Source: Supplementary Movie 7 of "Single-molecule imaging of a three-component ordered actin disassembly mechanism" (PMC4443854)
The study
The authors use multi-wavelength TIRF microscopy of purified proteins, with no cells, to ask how mammalian Coronin-1B (Cor1B), Cofilin-1 (Cof1) and AIP1 act on single actin filaments.

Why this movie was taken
Most of their other assays used filaments assembled beforehand and tethered to the glass. Here filaments are not tethered and are imaged in a mix that favours assembly: actin monomers, profilin and the formin Daam1, which promotes growth at filament barbed ends, together with Cor1B, Cof1 and AIP1. Green is Oregon-green actin, blue is Cor1B-SNAP649 and red is Cy3-Cof1; overlapping colours mix. AIP1, profilin and formin are unlabelled and cannot be seen. Dextran was added as a crowding agent to limit filament diffusion. Single merged panel. The printed clock runs from 00:00 to 18:50, read as min:s, which over 114 frames is about 10 s per frame. Scale bar 5 µm.

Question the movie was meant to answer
How do actin filaments behave over time in this mix, and where and when do the two labelled proteins appear on them?

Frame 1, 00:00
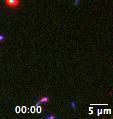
This is a purified actin turnover system, stripped of cells, in which assembly and disassembly can compete on the same filaments. Profilin delivers ATP-actin to barbed ends held by the formin Daam1, which stays on the end as it elongates. Subunits inside the filament then hydrolyse ATP and release phosphate. In other work, coronin prefers newer ATP or ADP-Pi actin, whereas cofilin prefers ADP-actin, twists the filament and promotes severing, which AIP1 strengthens. With filaments untethered and monomers available, the experiment asks whether Cor1B and Cof1 load onto growing filaments in sequence, and whether filaments break despite conditions favouring growth.

At clock zero, little polymer is established near the glass: most of the field, including the enlarged area, holds no filament, only diffuse background that probably includes unassembled actin. The exceptions are a few compact bodies. Most carry Cor1B, some with Cof1, and a large Cof1-rich one has actin signal at its core; these may be aggregates or short filament fragments. One curved piece about 3 µm long carries mainly Cor1B at one end and strong Cof1 plus Cor1B at the other, so binding is already uneven. A single frame cannot show which protein arrived first, or which end is barbed.

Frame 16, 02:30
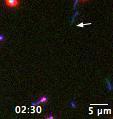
An actin filament is now elongating, and Cor1B follows the new polymer closely. Its visible part lengthens from about 1.5 to 7 µm, and its tip advances fairly steadily, which fits Daam1 adding profilin-actin at a barbed end: about 35 nm/s, or some 13 subunits per second. Because the rest of the filament lies out of view, sliding could contribute; its bending and swinging show that it is untethered.

The leading tip is relatively rich in actin and poor in Cor1B, most clearly at 01:40, while older segments carry more Cor1B. The lag is probably Cor1B binding time, perhaps plus nucleotide ageing. Cof1 is not clearly established along this filament, consistent with its preference for older ADP-actin. The Cof1 spots that come and go are probably drifting aggregates.

A second actin- and Cor1B-bearing piece enters at the opposite edge, while the short Cof1-rich filament keeps its uneven decoration. In retrospect, one small Cor1B piece at clock zero was probably the end of this growing filament. No severing is visible yet.

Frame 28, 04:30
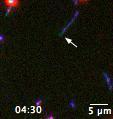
The tracked filament may have been severed while its far end keeps growing. By 03:40 a gap of 1.5 to 2 µm separates it from the part at the field edge. Faint Cor1B partly bridges that gap at 04:20 before it clears again at 04:30, so an untethered segment lifting out of the thin TIRF layer explains it about as well as a cut. The distal piece still lengthens, from about 6 to 8 µm in 40 s, and its tip remains actin-rich with little Cor1B. This favours elongation over sliding and fits Daam1 still working on the barbed end.

Cor1B coats most of this piece, while Cof1 concentrates at two places from about 04:10: its older end, beside the gap, and a spot only 1 to 2 µm behind the growing tip. The first fits subunits ageing towards ADP, and Cof1 with AIP1 could have cut there. The second lies on actin less than a minute old, so age cannot be all that guides Cof1.

The filament at the far side lengthens, and a new one with an actin-rich tip emerges from the large Cof1 body. The short Cof1-rich filament abruptly loses its brightest part between 04:20 and 04:30, through severing or movement out of view.

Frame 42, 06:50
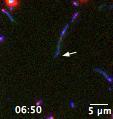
The tracked filament grows at one end while Cor1B and Cof1 load behind it, though Cof1 does not follow subunit age strictly. Its tip advances about 6 µm in 140 s, easing from about 50 to 40 nm/s, and Cor1B keeps filling in segments that were actin-rich shortly before, reaching close to the end by 06:50. Cof1 strengthens over Cor1B on the oldest 2 to 3 µm. It also stays at the younger spot, which remains fixed on the filament as the tip moves away; there Cor1B brightens only later, from about 05:50, the reverse of the expected order.

Between these two Cof1-marked stretches the filament gives way. Its halves step about 1 µm sideways at 05:10 to 05:30 and again at 05:50 to 06:10, realign in between and at 06:20, then part at 06:30, and a gap remains through 06:50. In other work cofilin severs at borders of decorated segments, faster on their pointed-end side [PMC7961102], so Cof1, probably with unseen AIP1, likely cut here, on the older side of the younger spot. Dips out of the TIRF layer remain possible for this gap and the earlier one.

A filament beside the large Cof1 body repeats the expected order: Cof1-rich end, Cor1B middle, actin-rich tip.

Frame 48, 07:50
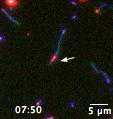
The tracked filament keeps growing at its young end while its old end is lost. The tip advances about 2 to 2.5 µm in 60 s, close to its recent pace, and the landmark within the filament where Cor1B and weaker Cof1 sit together stays put, so this is elongation rather than sliding.

The older edge recedes by 1 to 2 µm, and the separated Cof1/Cor1B piece shrinks from about 2.5 to 1 µm, widening the gap. Further severing or depolymerization would explain this, though the piece may also have tilted out of the TIRF layer. The gap has not closed again since 07:00, which makes a real cut more likely.

Intense, compact Cof1 appears just behind the tip within 10 s at 07:20. Loading on such young actin contradicts the age order, so this is probably a captured aggregate; faint actin continues beyond it. Another Cof1 spot appears just as suddenly at 07:40 on the end of a faint actin filament near the upper edge.

The far-side filament also extends, and a gap in it at 07:30 to 07:40 closes by 07:50, showing that brief gaps need not mean severing.

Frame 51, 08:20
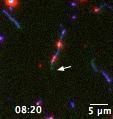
The tracked filament is elongating past the Cof1 patch near its young end. That patch stays fixed relative to the filament's Cor1B-rich landmark, while fresh actin with little Cor1B or Cof1 comes to extend roughly 1.5 to 2 µm beyond it, a gain of about 1.3 µm in 30 s. The patch therefore sits on the filament rather than travelling with the tip, and it has not stopped growth, which fits Daam1 still adding profilin-actin at the barbed end.

A second intense Cof1 spot appears mid-filament by 08:10 and holds through 08:20. Such abrupt, compact arrival on actin younger than the Cor1B-rich old end again suggests aggregate capture, although rapid cooperative binding is possible. No break is visible at either spot yet. The old end has not clearly shortened further.

The far-side filament's young tip also advances, but a gap of about 1 µm reopens within it. Severing is possible, as is another dip out of the TIRF layer. Beside the large Cof1 body, Cor1B now reaches almost to the filament's growing tip.

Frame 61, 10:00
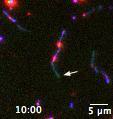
Growth and ageing are now running side by side on several filaments. The tracked filament adds about 2 to 2.5 µm beyond its fixed Cof1 patch in 100 s, somewhat slower than its early rate. This new segment swings freely, with little Cor1B at first and more along it by 10:00. Behind the patch, Cof1 joins Cor1B between the two bright spots. That could be age-dependent binding or spreading from the captured Cof1, yet no break opens there and the old end holds.

The filament beside the large Cof1 body makes the clearer case. Cof1 appears on its Cor1B-coated middle by 09:10, then a discontinuity opens on the younger side by 09:40 and persists. The distal piece shifts and extends, consistent with severing that leaves Daam1-driven growth intact, though lifting from the TIRF layer remains possible.

The far-side filament's gap closes by 08:40, so the gap at 08:20 was probably a dip out of view; it reopens later. Its tip grows about 3 µm, while Cof1 appears behind it by 09:30.

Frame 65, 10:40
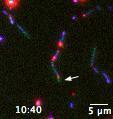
Cof1 arrives on very young actin near the tracked filament's growing end without visibly stopping elongation. A faint Cof1 signal at the tip at 10:20 becomes a compact actin- and Cof1-rich spot by 10:30, and fresh actin extends just beyond it by 10:40. The tip gains 1 to 1.5 µm in 40 s, near its early rate, so Daam1 probably still holds the barbed end. Since older actin behind this spot carries more Cor1B than Cof1, age alone cannot explain its position; a captured Cof1 cluster remains likely. The short filament near the lower edge that lost its Cof1-rich part at 04:30 also regains intense Cof1 in a single step at 10:20, another arrival too abrupt for ageing.

Beside the large Cof1 body, the older Cor1B/Cof1 piece kinks, and a small gap appears near its former Cof1-rich centre at 10:30 to 10:40 as Cof1 fades there. This could be a second cut, or bending at a cofilin-softened segment. The separated distal piece gains about 1 µm and Cor1B, keeping an actin-rich tip, which supports severing without loss of growth.

The far-side filament's gap closes by 10:20 and reopens, again favouring dips out of the TIRF layer.

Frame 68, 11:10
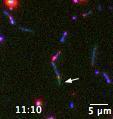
The tracked filament has very likely been severed at its mid-filament Cof1 patch, the clearest case so far. The patch had sat there since about 08:10; between 10:50 and 11:00 it disappears and a gap of 2 to 3 µm opens in its place. The older Cor1B-rich piece kinks and then straightens again, as if freed. Dense Cof1, probably with unseen AIP1, may have broken the lattice, with the Cof1-rich segment drifting away; lifting from the TIRF layer is less likely but possible.

The young piece keeps elongating by 1 to 1.5 µm. Its newest Cof1 spot stays behind while actin extends beyond it, and Cor1B fills in behind that spot, so the cut has not disturbed Daam1-driven growth.

A gap also opens on the far-side filament near weak Cof1, though that filament has dipped before. Beside the large Cof1 body, the small inner gap has closed, so bending is likelier than a second cut; the main gap also nearly closes at 11:00, weakening that severing call.

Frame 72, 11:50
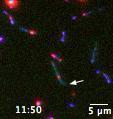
The severing call on the tracked filament is now much stronger. The stub behind its older Cof1 patch swings through about 90° between 11:10 and 11:30, ending up pointed towards the young piece, and then holds there. A stub still joined to the Cor1B-rich old piece could not do this, and that old piece turns separately. A gap also appears at 11:20 between this patch and the younger filament, but nearly closes at 11:30, so the patch may be a flexible hinge rather than a second cut, or the fragment may simply remain stuck nearby.

Beyond the newer Cof1 spot, the young segment gains Cor1B and lengthens by perhaps only 0.5 µm in 40 s, so growth may have slowed, though its faint tip swings. The far-side filament extends its actin-rich tip by 1 to 1.5 µm while its gap persists, making severing there more credible.

On the piece near the large Cof1 body, intense Cof1 arrives at the growing end by 11:40, too abruptly for subunit ageing; aggregate capture is probable.

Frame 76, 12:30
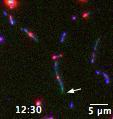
The tracked filament's young piece is still growing, so the slowdown suggested earlier was at most brief. Measured from its fixed newer Cof1 spot, the tip gains roughly 1.5 to 2 µm in 40 s, close to its early rate or slightly faster, although the swinging tip makes this approximate. Actin still leads at the tip while Cor1B fills in behind it, fitting Daam1 adding profilin-actin faster than Cor1B binds.

The stub beyond the older Cof1 patch keeps turning, and by 12:30 the young piece's old end has swung sideways while that patch holds still. The patch is therefore either a flexible hinge or already cut.

On the piece near the large Cof1 body, actin emerges 1 to 2 µm beyond the recently arrived Cof1 by 12:20 to 12:30, so that Cof1 did not block growth. The older piece there gains Cof1 and shows a gap at its Cor1B-rich end, possibly a new cut. The far-side young piece extends slightly, and Cof1 now joins Cor1B on its older half, the expected age order.

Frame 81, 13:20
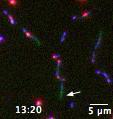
The tracked filament's young end keeps growing while a probable new break forms behind it. Measured from the fixed newer Cof1 spot, the actin-rich tip gains about 2 to 2.5 µm in 50 s, near its early rate. About 1.5 to 2 µm beyond that spot the filament bends sharply at 13:10. By 13:20 the kink tightens, weak Cof1 marks its elbow, and the younger segment looks offset, perhaps separated. This is consistent with Cof1, perhaps with AIP1, softening or cutting the lattice, but one frame cannot prove severing.

The Cor1B-coated old piece freed at 11:00 stays about 3.4 µm long. Growth at the early rate would have added about 5 µm by now, so its young-side end, a new barbed end if it was cut there, is not elongating. In other work Cof1, AIP1 and coronin stay near newly cut barbed ends and block their growth [PMC10638096].

A second Cof1 spot leaves the older patch by 13:20 and aligns with the young piece, probably marking its end and favouring a cut over an intact hinge. The piece near the large Cof1 body gains 1.5 to 2 µm beyond its Cof1, and the far-side tip advances similarly. The large body itself loses over half its signal in one step at 13:20, so part of it probably came away from the glass. The older piece's Cor1B-end gap narrows, weakening the possible cut noted at 12:30.

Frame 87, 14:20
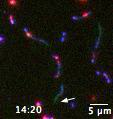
The break suspected at the tracked filament's kink now looks real. By 13:30 the weak Cof1 beyond the elbow has vanished, and a gap opens between the newer Cof1 spot and the young actin-rich piece. The gap persists for 50 s at roughly 1.5 to 2 µm while the older piece stays put with Cof1 at its exposed end, favouring severing at a Cof1-marked bend over a dip out of the TIRF layer. The released piece swings and carries Cor1B behind an actin-rich tip, but its visible length hardly changes. Growth may have slowed, or tilting may hide part of it.

Daam1-driven assembly probably continues elsewhere: the far-side tip and the one beyond the large Cof1 body's neighbouring piece each gain about 2 µm in 60 s. On the far-side piece a second gap opens from about 13:20 and stays open, between the Cof1-marked older half and the Cor1B-coated part nearer the tip. Cof1 on that half stays about as strong as at 12:30, apart from a flicker at 14:20, while its actin and Cor1B fade, which fits severing at the edge of a Cof1-bearing segment, though a dip cannot be excluded.

Near the large Cof1 body, the older piece's Cor1B-rich end disappears by 13:50, reviving the cut I had discounted at 13:20, though it may only have drifted from view.

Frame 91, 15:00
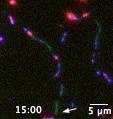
The tracked filament's young end probably still elongates, which favours a tilted tip over the slowdown suggested at 14:20. Its Cor1B-coated base stays put while the actin-rich tip ends up about 2.5 µm farther along by 15:00, though swinging or drift may inflate this. The young segment bends sharply at 14:40, then a gap opens beside the Cor1B-coated part at 14:50 and reaches about 2 µm. No Cof1 marks this gap, so severing is less supported here than at the earlier breaks; a flexible segment lifting out of the TIRF layer could look the same.

The small Cof1 spot next to the tracked filament's older patch disappears at 15:00, leaving a narrow gap, perhaps another cut. The short Cof1-rich filament near the lower edge vanishes between 14:50 and 15:00, actin, Cor1B and Cof1 together, so it more likely came off the glass whole than depolymerized. The far-side filament's second gap stays open.

The far-side tip and the tip near the large Cof1 body each gain about 1 to 1.5 µm, with Cor1B still trailing actin. Intense Cof1 reaches a Cor1B-bearing piece near the upper edge between 14:50 and 15:00, fast enough to suggest aggregate capture rather than ageing.

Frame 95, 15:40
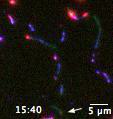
A probable severing event now occurs on the piece near the large Cof1 body, at the old-side edge of the Cof1 patch it gained around 11:40. The short Cor1B-coated stub beyond the patch turns at 15:10 and stands nearly at right angles by 15:20. By 15:30 it lies apart, and it then rotates on its own 2.5 to 3 µm from the patch. Both parts stay in view, so neither has simply dipped away, but a thin link hidden from the TIRF layer could still join them. Cof1 stays on the young piece's old end. In other work cofilin clusters sever faster at their pointed-end side [PMC7961102], which would be this edge if the growing end is barbed; AIP1 may help. The opposite end gains about 1 µm, so Daam1 probably still elongates it.

The tracked filament's actin-rich young piece curls, and its old end swings away from the Cor1B-coated base, roughly doubling the gap to 4 to 5 µm. This makes severing likelier than I allowed at 15:00, though no Cof1 marked the site. Its visible length barely changes, so growth is uncertain. The far-side tip advances about 1 µm.

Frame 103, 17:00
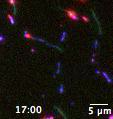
Old ends are now being lost while young ends keep growing. On the tracked filament, the older Cof1 patch, already isolated by gaps on both sides, vanishes between 15:50 and 16:00, and Cof1 at the neighbouring piece's exposed end fades too, leaving that piece shorter and dimmer. Severed Cof1-rich fragments probably diffuse away; a Cof1/Cor1B spot seen elsewhere by 16:40 might be one of them. The actin-rich young piece lengthens from about 3.5 to at least 4.5 µm before it leaves the field, suggesting continued Daam1-driven growth, which was uncertain at 15:40.

The far-side tip also advances about 2 µm, but by 16:00 a persistent gap separates its young actin from the Cor1B-coated part. Without visible Cof1 there, a TIRF dip remains as plausible as severing. At the site of the large Cof1 body, a new actin-rich filament with little Cor1B emerges at 16:50.

The piece beside its turning stub gains about 1.5 µm, roughly half its early pace, with Cor1B following. The stub is back against the filament at 16:00, pulls about 3 µm away again at 16:20 to 16:30, and returns to the Cof1 patch by 16:40. An unseen tether or crowding may therefore be holding it nearby, which leaves its release uncertain.

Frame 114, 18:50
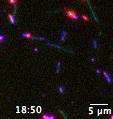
The filaments end as short, mostly protein-coated pieces behind actin-rich young ends, at least some of which are still growing. The piece with the stub shows this best: its tip gains almost 3 µm in 110 s, about 26 nm/s, only partly recovering from the slowing at 17:00, and Cor1B still trails the tip. Its two halves sit slightly out of line from 17:10, a gap is clear at 17:50, and by 18:50 the sides are well offset. It lies at the younger edge of a Cor1B segment with weak Cof1, which fits cutting at a cofilin boundary, perhaps with AIP1. Its stub settles in line with the Cof1 patch by 17:30 and stays there, favouring a flexible hinge or tether over full release; re-annealing is possible.

A large Cof1 cluster touches the tracked filament's Cor1B-coated base for one frame at 17:10. Cof1 there then builds up until 18:20, over Cor1B bound minutes earlier, and falls again by 18:50 without a visible break.

The far-side filament's actin-rich piece, now crossing the upper edge, loses about 3 µm of its older end by 18:10, when most of the Cof1-marked segment farther back also vanishes. Severing, tilting or drift could contribute. Most Cor1B-rich fragments persist but do not regrow: the one freed at 11:00 is still about 3.3 µm long. Cor1B coating alone therefore does not quickly dismantle actin, and the new ends stay inactive although monomers are present.

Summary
In this purified mix, assembly at young ends and disassembly of older parts run together on the same filaments. At 00:00 there is little polymer. By 02:30 one filament elongates at about 35 to 40 nm/s, which fits Daam1 adding profilin-actin at the barbed end. The tip stays actin-rich while Cor1B fills in behind it. From about 04:10 Cof1 joins Cor1B on the oldest part, but also sits at a spot close behind the tip, where Cor1B brightens only later. A gap opens between these two sites at 06:30. Compact Cof1 patches also land on young actin (07:20, 08:10, 10:30) without stopping growth. Ageing from ATP to ADP could explain part of this pattern, but nucleotide state was not seen.

The best-supported severing is at 11:00, where a Cof1 patch vanishes, a gap opens, and both sides later turn independently. The far-side filament parts at 11:10 and never rejoins. Another probable break follows a Cof1-marked bend at 13:20 to 13:30. Original young ends continue elongating, while several Cof1-rich old pieces disappear. The old fragment freed at 11:00 stays about 3.3 µm long to 18:50.

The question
The movie answers this partly. Filaments grow at one end while they probably break farther back, despite conditions favouring assembly. Cor1B's lag behind the growing tip is clear on several filaments (tracked filament 02:30 to 06:50 and 14:20; neighbouring filament 18:50). Cof1 after Cor1B on older actin is seen on the tracked filament's oldest part from 04:10, at 09:10 near the large Cof1 body, on the far-side filament at 12:00 and on the tracked filament's base at 17:50 to 18:20. Cof1 on young actin from 04:10 and the sudden patches break this order. In other work coronin binds first, recruits cofilin, and AIP1 then triggers severing [PMC10638096]. Severing is supported at 11:00 to 11:30, but other gaps could be filaments leaving the TIRF layer, since several closed again. AIP1's and Daam1's roles cannot be separated, because neither is visible and no condition omits them.

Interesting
First, old fragments do not regrow. The piece freed at 11:00 would have gained over 10 µm by 18:50 at the pace of the growing tips, yet its length is unchanged. Its newly exposed end may be blocked by AIP1, Cof1 and Cor1B, as reported elsewhere [PMC10638096], or may lack a formin. Confidence in the lack of growth is high, in the cause moderate. Labelled AIP1, or the same mix without AIP1 or Cor1B, would test this.

Second, Cof1 patches appear within about 10 s on young actin, and growth continues past them. They are probably captured aggregates, though cooperative binding is possible. Meanwhile Cor1B-rich fragments persist for minutes with little Cof1, so Cof1 may be limiting; coronin is reported to recruit cofilin rather than exclude it. Confidence is moderate. Ultracentrifuged Cof1, faster imaging and Cof1 titration would distinguish these.

Third, pieces swing about Cof1 patches, and one stub lies apart at 15:30 and again at 16:20 to 16:30 but realigns by 17:30. Cof1-rich segments may act as flexible hinges before, or instead of, breaking; re-annealing or trapping by crowding or surface contact is also possible. Confidence is low to moderate. Bending-fluctuation analysis, two-colour end-labelled filaments and flow after apparent breaks would test this.

